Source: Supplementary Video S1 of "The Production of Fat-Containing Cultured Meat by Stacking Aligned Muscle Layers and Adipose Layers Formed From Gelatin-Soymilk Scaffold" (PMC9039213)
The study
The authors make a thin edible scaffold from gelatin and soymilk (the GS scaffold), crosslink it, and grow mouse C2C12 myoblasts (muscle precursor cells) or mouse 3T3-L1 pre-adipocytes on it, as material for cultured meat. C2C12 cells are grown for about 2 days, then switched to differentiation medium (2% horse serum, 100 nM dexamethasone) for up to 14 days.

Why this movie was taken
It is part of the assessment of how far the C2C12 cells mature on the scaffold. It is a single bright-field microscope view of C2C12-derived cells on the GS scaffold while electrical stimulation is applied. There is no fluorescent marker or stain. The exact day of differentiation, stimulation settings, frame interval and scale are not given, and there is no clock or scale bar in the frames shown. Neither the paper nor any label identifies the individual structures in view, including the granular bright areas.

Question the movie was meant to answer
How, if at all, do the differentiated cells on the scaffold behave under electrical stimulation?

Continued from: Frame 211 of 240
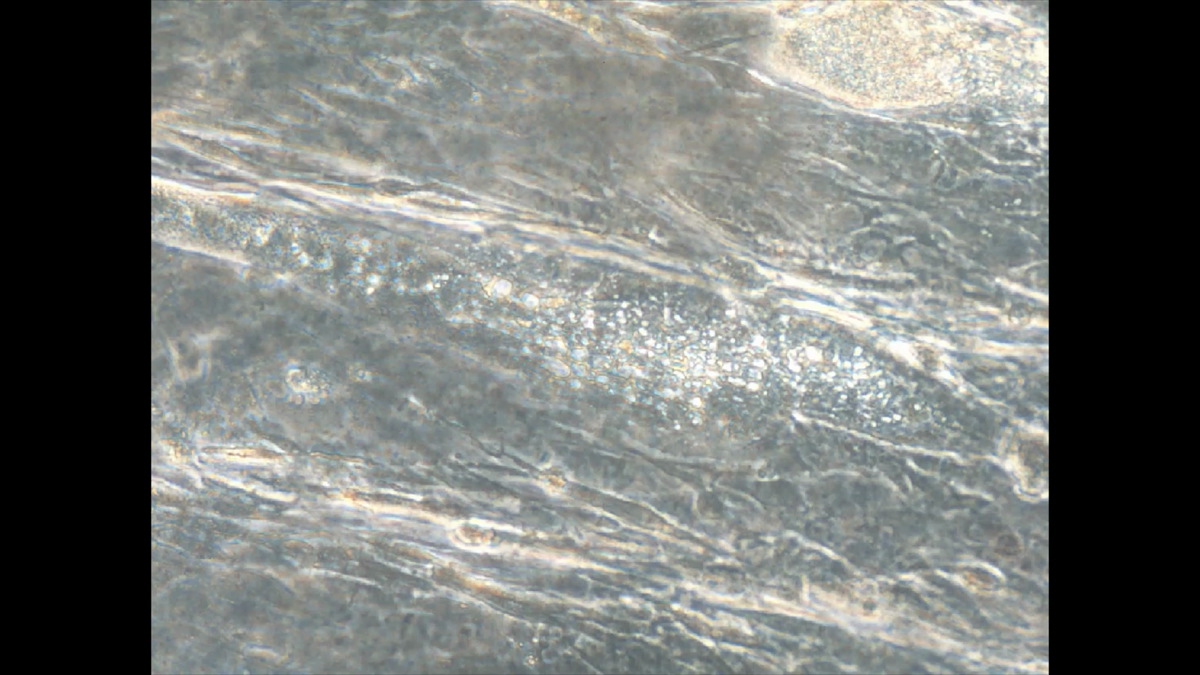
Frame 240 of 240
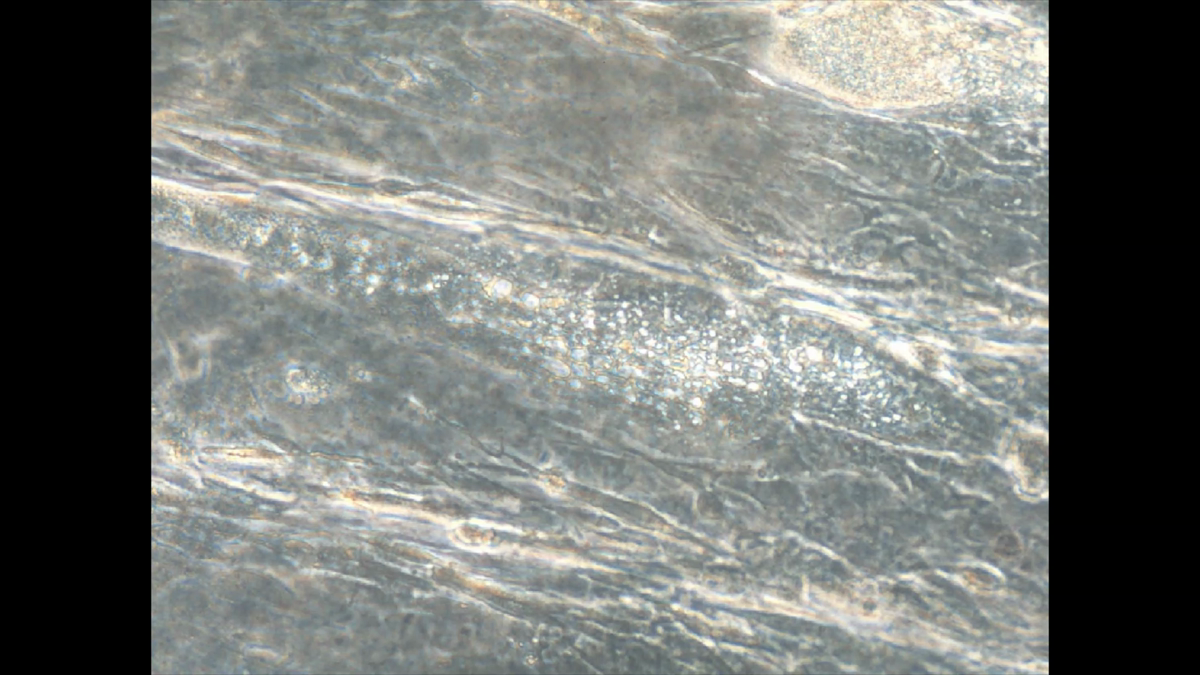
The granular body ends the movie at rest, with its granules within about a tenth of their width of their starting places over most of its length. The fine processes and spindle-shaped cells beneath it and the bands beyond are in place as well, so the contraction left no lasting deformation in the cell or its neighbours.

In the tapered end, granules on either side of the zone where the contraction began are creeping together again by a very small amount. The same slow creep preceded the earlier contraction, so the cell may be loading toward another one, but it is too small and too short to tell.

The cell has completed one contraction–relaxation cycle, with no blebbing or detachment, so its machinery for shortening and recovery works and gross damage is not apparent. One cycle cannot show a rhythm. Whether a pulse or the cell's own calcium release set it off remains open, and the other bands never contracted visibly.

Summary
The granule-packed tapering body is a contracting cell, almost certainly a myotube. One slow wave of contraction and relaxation crosses it. After a small, reversible movement at its lower margin (frames 1–50), the tapered end begins to shorten by about frame 70, shortens abruptly at frames 85–91 and peaks near frame 97, at about 12% local shortening. The contraction then splits. One front runs to the tip and ends near frame 121. The other crosses the crowded middle (about frames 105–142) at roughly a granule's width per frame, then slows and weakens through the narrow end, fading by about frame 195. Ahead of each front the cytoplasm is stretched; behind it the granules return. A weaker second zone at the field's edge slowly draws the narrow end outward and lets go at about frames 142–163. By frame 211 the body is back near its starting shape.

Strands touching the body are tugged by a fraction of a granule's width and return. The lower bands and the finely granular mass do not move.

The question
Partly answered. One differentiated cell on the scaffold contracts and relaxes fully, so it has working sarcomeres and a means to raise and clear calcium, although no marker shows either. The other bands do not contract visibly. The movie does not show that the pulses drive the contraction: pulse timing is not given, only one cycle is seen, and there is no unstimulated control. Field pulses can make C2C12 myotubes contract in rhythm with each pulse, while a few contract without any stimulation (PMC3534077). In cultured rat myotubes, spikes spread at 150–200 cm/s (PMC5095645), so a pulse-triggered spike should activate the whole cell almost at once. A front that needs about 100 frames to cross it looks more like a regenerative calcium wave, unless the filming was extremely fast. Stimulation may still have started it.

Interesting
1. Contraction starts at one site and spreads both ways, keeping about 10% shortening across the crowded middle. This suggests calcium release regenerated along the cell instead of uniform excitation–contraction coupling; calcium waves of 15–72 µm/s occur in caffeine-treated myotubes expressing frog β-ryanodine receptors (PMC2902508). Sure of the wave, moderately sure of the carrier. Test with fast calcium and voltage imaging beside recorded pulses, with tetrodotoxin, nifedipine or ryanodine.

2. The wave halves in speed and strength in the narrow end, where a second zone had been active. Sparser sarcomeres, refractory release sites or prior stretch could explain it. Low confidence. Test by mapping α-actinin and ryanodine receptors in the same cell after filming.

3. The contracting cell is the one packed with refractile granules, and these granules move in order with the cytoplasm. They could be lipid droplets or vacuoles; their identity is uncertain, but they do not prevent contraction. Test with BODIPY, LysoTracker and a viability dye, and compare contraction in granular and clear myotubes.

